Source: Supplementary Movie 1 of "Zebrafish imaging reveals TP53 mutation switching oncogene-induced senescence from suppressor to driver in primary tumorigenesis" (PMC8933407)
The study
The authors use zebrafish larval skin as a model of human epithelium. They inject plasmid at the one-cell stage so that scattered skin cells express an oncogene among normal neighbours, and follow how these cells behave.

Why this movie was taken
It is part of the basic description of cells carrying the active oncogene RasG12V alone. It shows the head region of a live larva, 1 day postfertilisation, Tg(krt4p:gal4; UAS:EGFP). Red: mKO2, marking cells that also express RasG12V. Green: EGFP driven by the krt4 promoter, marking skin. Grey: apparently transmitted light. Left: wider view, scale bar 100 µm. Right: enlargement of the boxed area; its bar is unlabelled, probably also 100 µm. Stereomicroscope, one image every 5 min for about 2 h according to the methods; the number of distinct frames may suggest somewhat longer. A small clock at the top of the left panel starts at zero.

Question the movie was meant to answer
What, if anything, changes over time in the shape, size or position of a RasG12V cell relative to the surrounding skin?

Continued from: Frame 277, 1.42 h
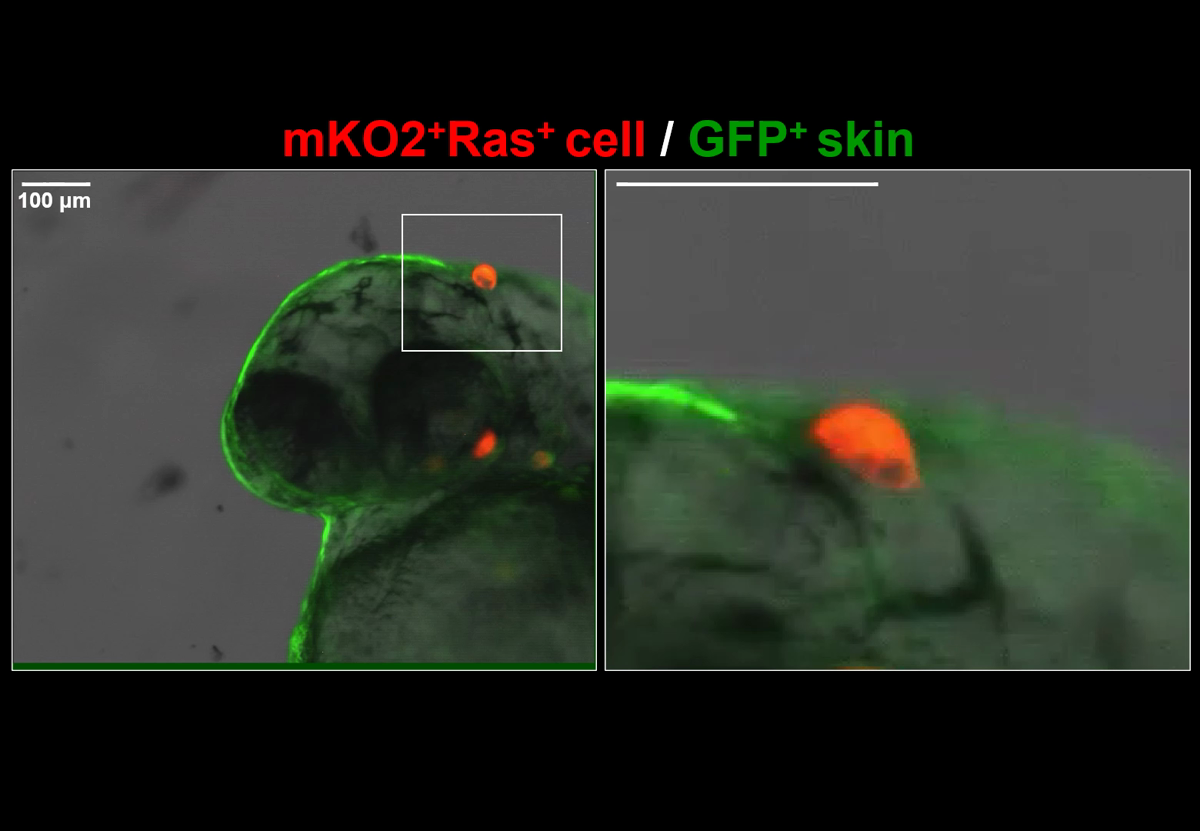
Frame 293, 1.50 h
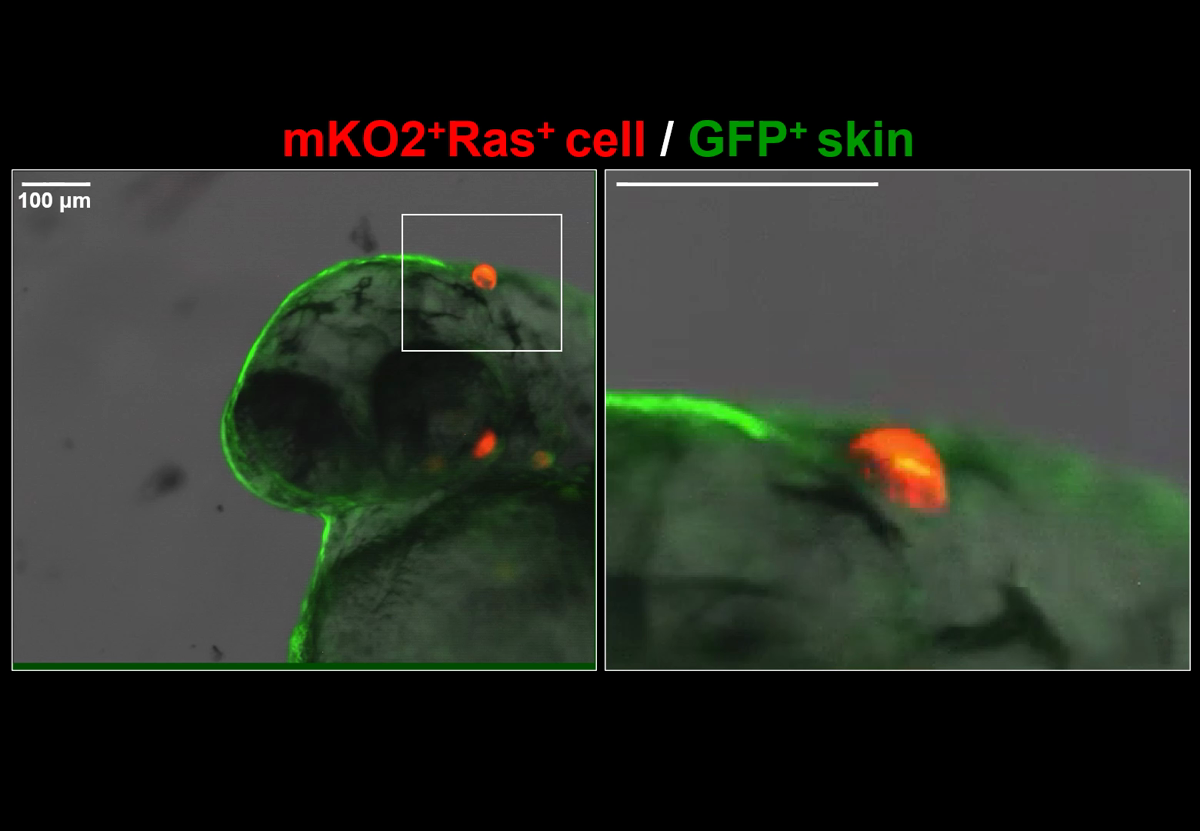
The RasG12V cell keeps compacting while staying lodged in the skin. Its inner end is now blunt where a short tail remained, giving a steep-sided dome about 44 µm along its long axis, slightly shorter than before. Continued cortical contraction could absorb the last tail, but the pigmented structures beneath also change outline, so the head has probably turned too.

The cell and the bright edge of EGFP skin ahead of it move together by about 15 µm, and the cell's top stays about 5 µm inside the local skin contour. It is being carried with the epidermis, with no sign of expulsion in this step.

A narrow EGFP-positive streak now crosses the cell's middle, between a bright mKO2 upper part and a dimmer, mottled inner part. It may be a fold or border of EGFP-positive skin pressed against the cell, or the cell's own krt4 activity. This weakens my suggestion at 1.42 h that the skin was parting there, and the dark spot seen then is no longer distinct, so a stable vacuole is less likely.

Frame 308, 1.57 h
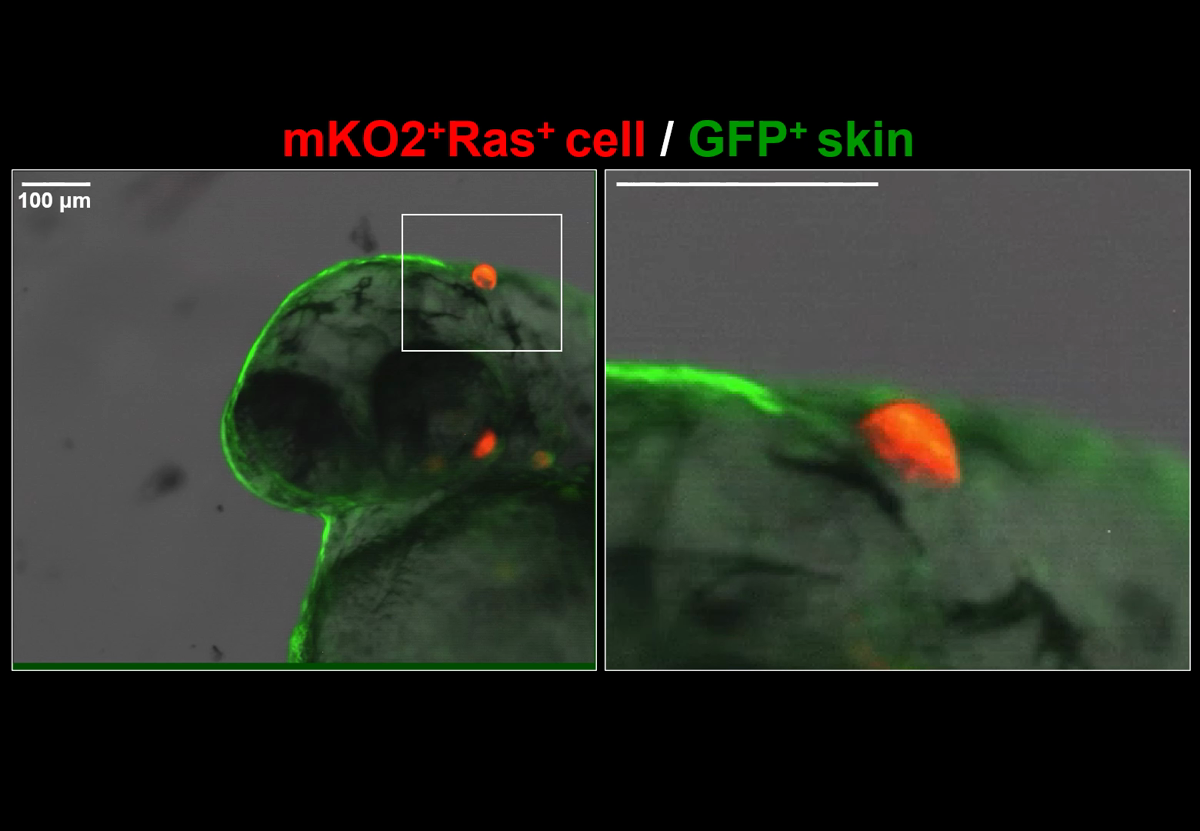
The RasG12V cell keeps its compact dome and stays seated in the skin, with little change in form from the previous image and no move toward expulsion. Its long axis remains about 44 µm, and its steep sides and blunt inner end are little changed. The cell and the bright edge of EGFP skin ahead of it rise together by about 10 µm, and the deeper pigment cells rise nearly as far, about 8 µm. The whole head has therefore moved and carried the cell with it; the cell has not climbed on its own, and its top stays about 5 µm inside the local skin contour.

Faint EGFP still lies just above the cell's top, so EGFP-positive skin probably still covers it, although a thin sheet beside it could look the same. The EGFP streak across its middle is much weaker, and mKO2 now fills the body more evenly. That makes the cell's own krt4 activity, which I suggested at 1.50 h, less likely, because EGFP protein should not disappear between two images; a skin fold seen from a changing angle fits better.

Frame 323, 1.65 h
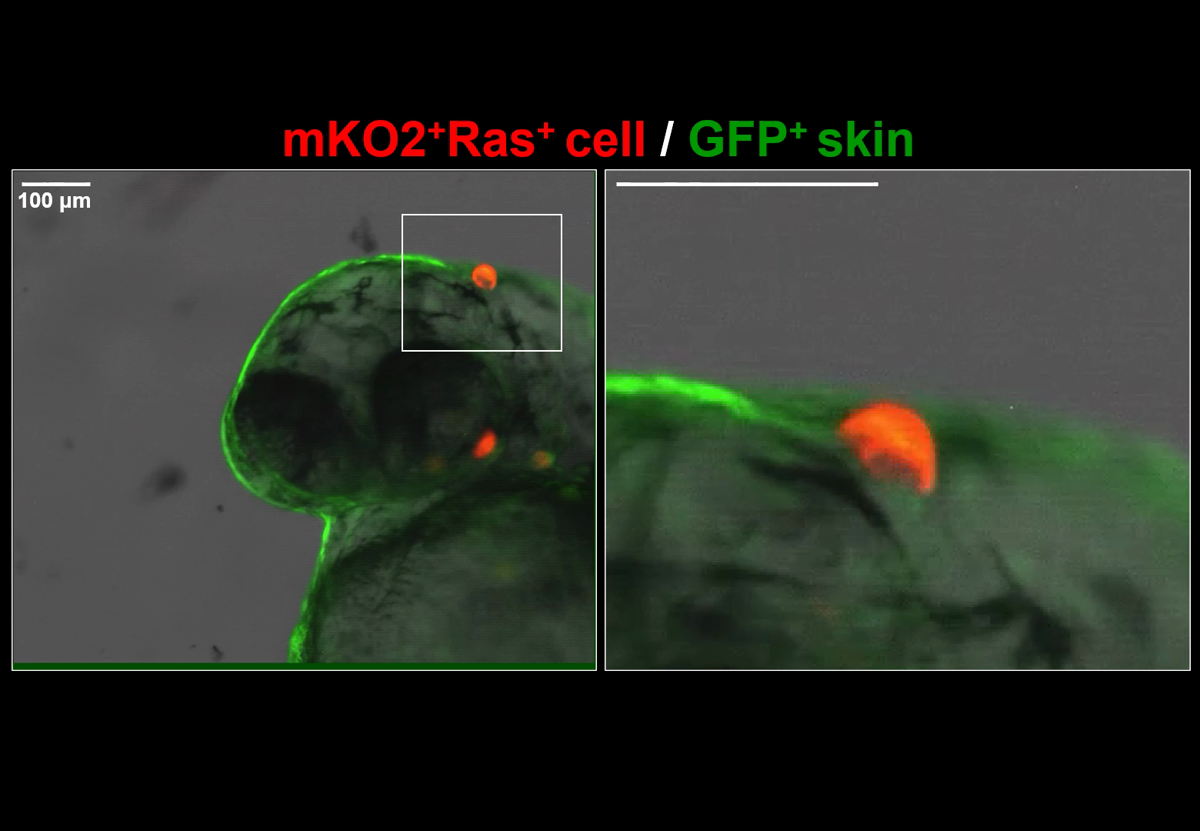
The RasG12V cell is becoming a curved cap, with a hollow opening in its underside while it remains lodged in the skin. The hollow appears between one image and the next, between two prongs of bright mKO2. The cell's span stays near 44 µm, so it is changing shape or internal layout rather than shrinking. Dim mKO2 remains inside the hollow, which suggests thinned cytoplasm or a large vacuole, or a base that is arching up as its rim stays attached. A turned view of an already cupped cell would look the same.

This is the stage the wider view showed at about 0.70 h. The forward pigment streak stays clearly separate from the hollow here, so that streak is not what darkens it, though other pigment could be.

The EGFP just above the cell's top has weakened, and the cap now lies about 4 µm inside the outer skin contour, having gained no more than 1 to 2 µm. Cell, skin and deep pigment shift forward together by roughly 6 to 8 µm, so the head moved again and expulsion is still not shown.

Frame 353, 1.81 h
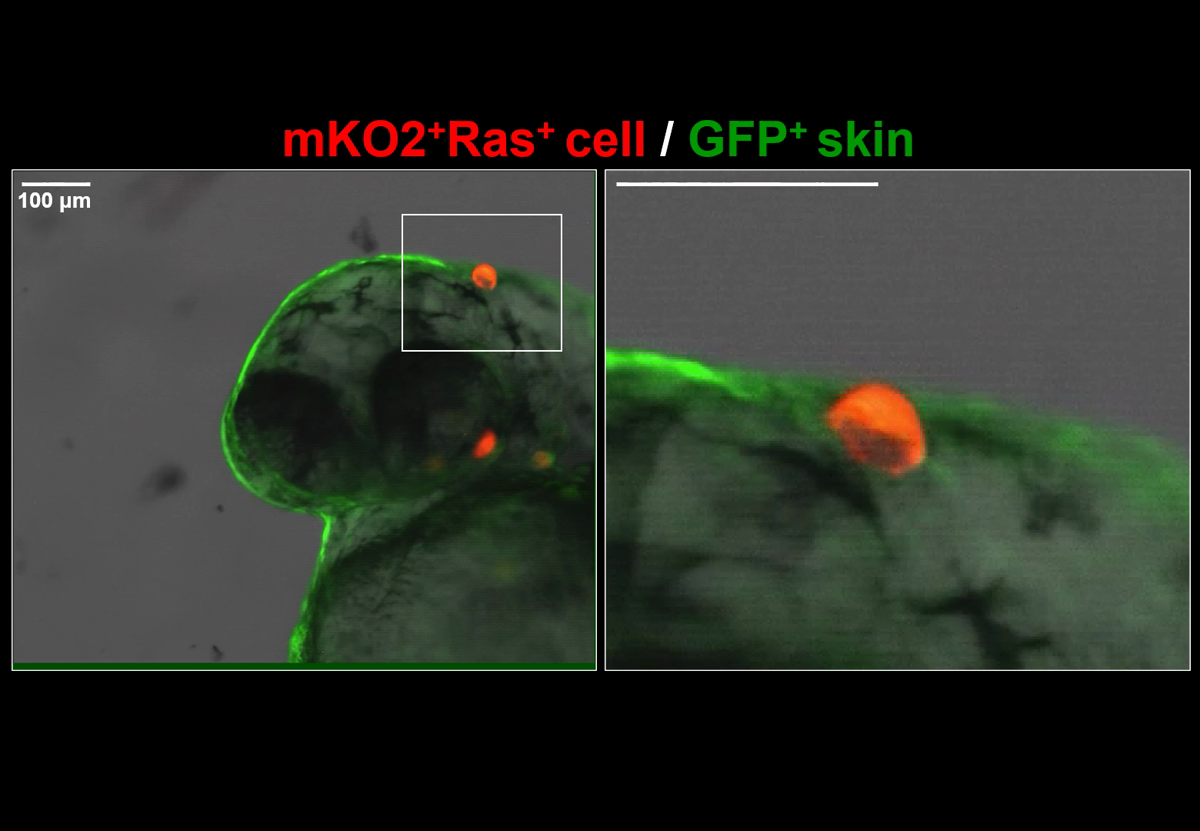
The RasG12V cell is changing from a cupped cap into a fuller, blunt-based body as its top reaches the skin surface. Its long axis shortens only slightly, from about 44 to 42 µm, while its short axis grows by 1 to 2 µm to about 30 µm and its inner prong merges into a blunt underside; an angular forward corner remains, so it is not yet round. High cortical tension with weak attachment at the base would probably produce this, although the head also moves at both steps and a turned view may contribute.

The dim hollow is now bordered below by a thin mKO2 rim, so it appears to lie within the cell's outline. This weakens my 1.65 h idea of a base arching up from an attached rim. A large vacuole, the nucleus or overlying pigment fits better.

The cell's top rises by about 3 µm relative to the local skin contour and is now roughly level with it, and the EGFP signal just above the cell has almost gone. It does not rise above the bright EGFP skin farther ahead on the curved head, and EGFP skin still flanks it on both sides. The cell is at the surface and perhaps slightly protruding, but extrusion has not been shown.

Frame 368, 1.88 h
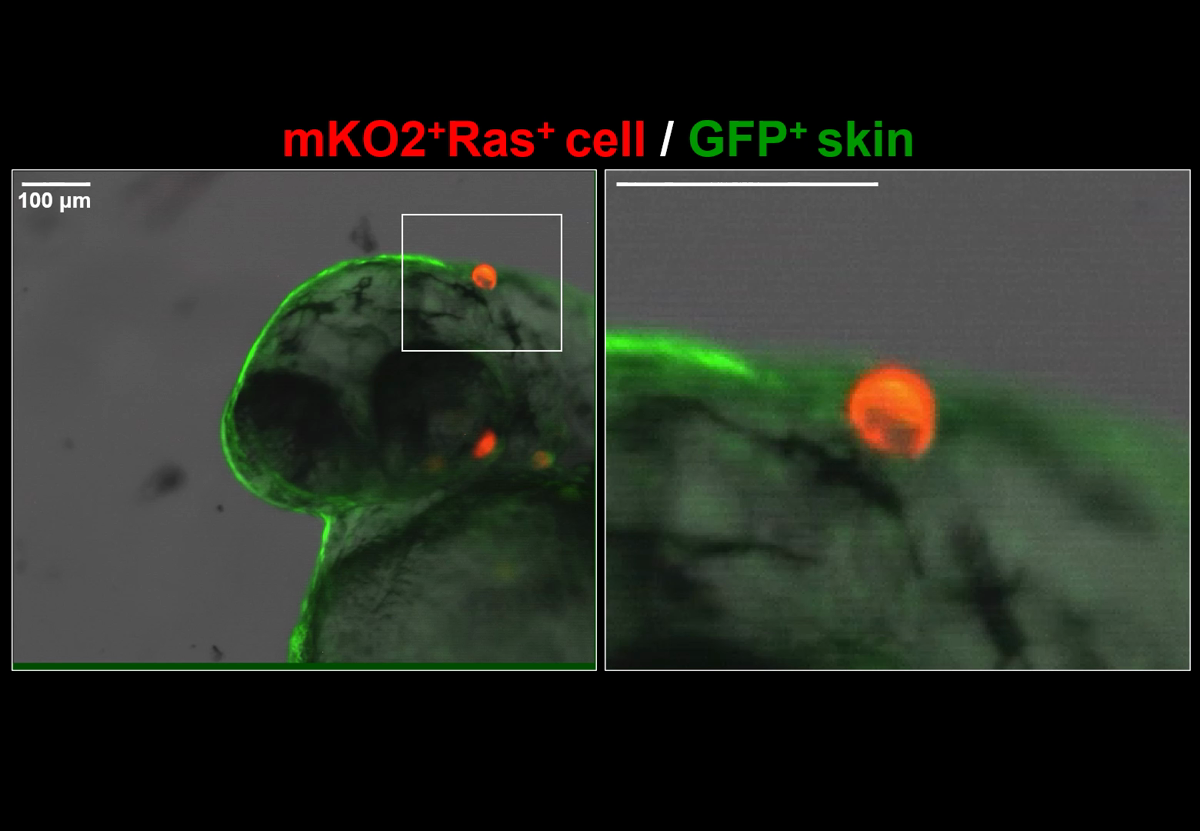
The RasG12V cell finishes rounding into an almost spherical body while staying seated in the skin. This is the largest single gain in roundness of the sequence: the angular forward corner is lost between one image and the next, the long axis falls from about 42 to 39 µm, and the short axis grows from about 30 to 34 µm. The form matches the last image of the wider view, so the replay has caught up. High cortical tension with few remaining spread attachments would probably produce this form, but the pigment cells beneath also change outline, so a turn of the head may contribute.

The dim hollow is now split into smaller patches, with mKO2 around most of its edge. This favours a vacuole, nucleus or overlying pigment over an undercut base.

The cell's top rises about 7 µm and the EGFP skin ahead about 5 µm, so most of the movement is shared with the epidermis. Its top is level with, or just past, the skin contour, and EGFP skin flanks both sides. Rounding is well supported; detachment is not shown.

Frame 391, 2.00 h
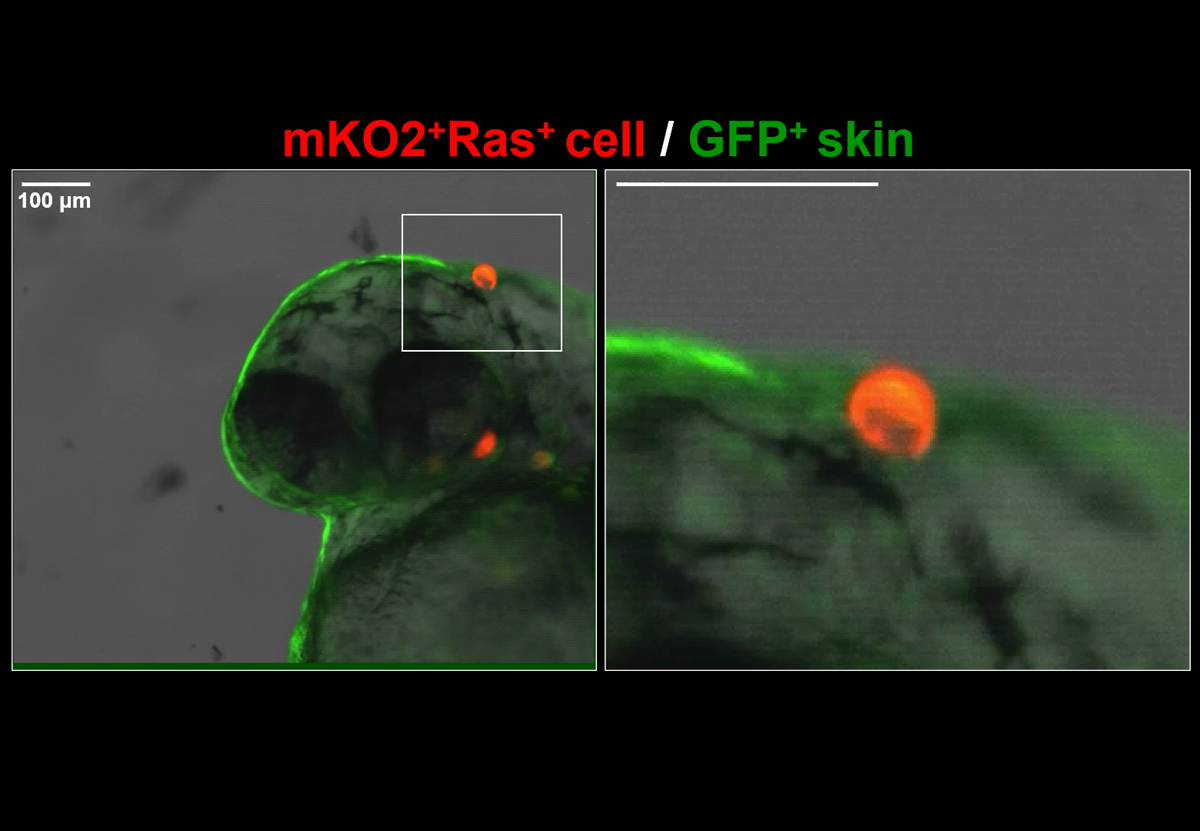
The RasG12V cell shows no further change: it remains a nearly round body, about 38 by 34 µm, seated at the skin surface with EGFP skin on both sides. Both views now show this same endpoint and nothing in the tissue moves, because the movie rests on its last image. This stillness is therefore not evidence that the rounded cell is stable.

The two passes record one event, not two. A spread cell about 50 µm long drew in its tapered ends, became a dome and then rounded up, while its short axis grew from about 22 to 34 µm. Ras-driven cortical tension with weakened attachment probably underlies this, but neither was measured. Turning of the head adds some of the apparent change, yet a flat cell carried to the head's edge should look thinner, so the thickening is probably real. Over the same sequence the cell's top went from nearly 20 µm inside the outer EGFP contour to level with it or just past it. The early half of that approach came with the head's roll; the later, slower part fits the start of apical protrusion, but detachment is not seen. Another elongated RasG12V cell remains lower on the head, so the response is not synchronous.

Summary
The larval epidermis is a thin barrier in which scattered RasG12V cells sit among normal neighbours. In cultured epithelia, normal neighbours make RasV12 cells round and contractile (PMC6548300) and the Ras cells are extruded apically (PMC7080752). Neither contraction nor squeezing was measured here.

At 0.00 h the dorsal RasG12V cell is spread and tapered, about 50 by 22 µm, inside the EGFP-marked skin. It draws in its ends to form a dome by 0.62 h, a cap by 0.92 h and a nearly round body, about 38 by 34 µm, by 0.94 h. The enlargement replays this same event from about 1.03 to 1.88 h, after which the image is still. The event consists of thirteen images shown twice, about one hour if they are 5 min apart, so label times give the order of events, not their true duration.

Three other RasG12V cells disappear, at about 0.4, 0.5 and 0.65 h, each leaving a faint mKO2 trace; the last two were compact beforehand. One elongated cell and a small one stay. The head moves throughout, altering apparent shapes.

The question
Shape changes most clearly: the dorsal RasG12V cell goes from tapered (0.00 h) to dome (1.42 h), cupped cap (1.65 h) and near-sphere (2.00 h, enlargement). Its length falls by about a quarter while its short axis grows by about half, and its outline area does not fall, so it rounds up rather than shrinks. A turned view may contribute, and cell volume cannot be judged.

Position relative to the skin changes too. The cell's top goes from nearly 20 µm inside the outer EGFP contour to level with it or slightly past it, with EGFP skin on both sides. The first half comes while the head rolls and the contour descends; the later approach, from about 10 µm, is slower and more likely to include real protrusion. This fits early apical extrusion, but detachment is never seen, and the still ending says nothing about the cell's fate. In the paper's second RasG12V movie a round cell stands clear of the skin and then drifts free, which is not seen here.

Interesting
1. RasG12V cells respond at different times: some vanish while one stays elongated. Ras dose, skin layer or local neighbours might set the timing. I am moderately sure of the asynchrony, but not that the lost cells were shed. No floating body is seen, and in zebrafish epidermis KRasV12 cells can also extrude basally, blebbing and losing fluorescence (PMC8664939). Confocal stacks with mKO2 quantified, plus a death reporter, would separate apical loss, basal loss, lysis and loss from view.

2. A dim hollow opens as the cell rounds (1.65 h) and is later ringed by mKO2 (2.00 h). It could be a vacuole, as Ras can drive macropinocytosis, or the nucleus or overlying pigment. My confidence is low. Membrane and nuclear markers, dextran uptake and pigment-free larvae would test this.

3. The small mKO2-positive cell near the trunk also seems to carry EGFP, whereas the elongated one lower on the head shows little (0.92, 1.42 h). They may occupy different layers or differ in krt4 activity, or EGFP may merely overlap; EGFP alone cannot tell, because krt4 lines differ in the layers they mark. My confidence is low. Optical sections with p63 (basal) and periderm markers would decide, and show whether layer affects fate.

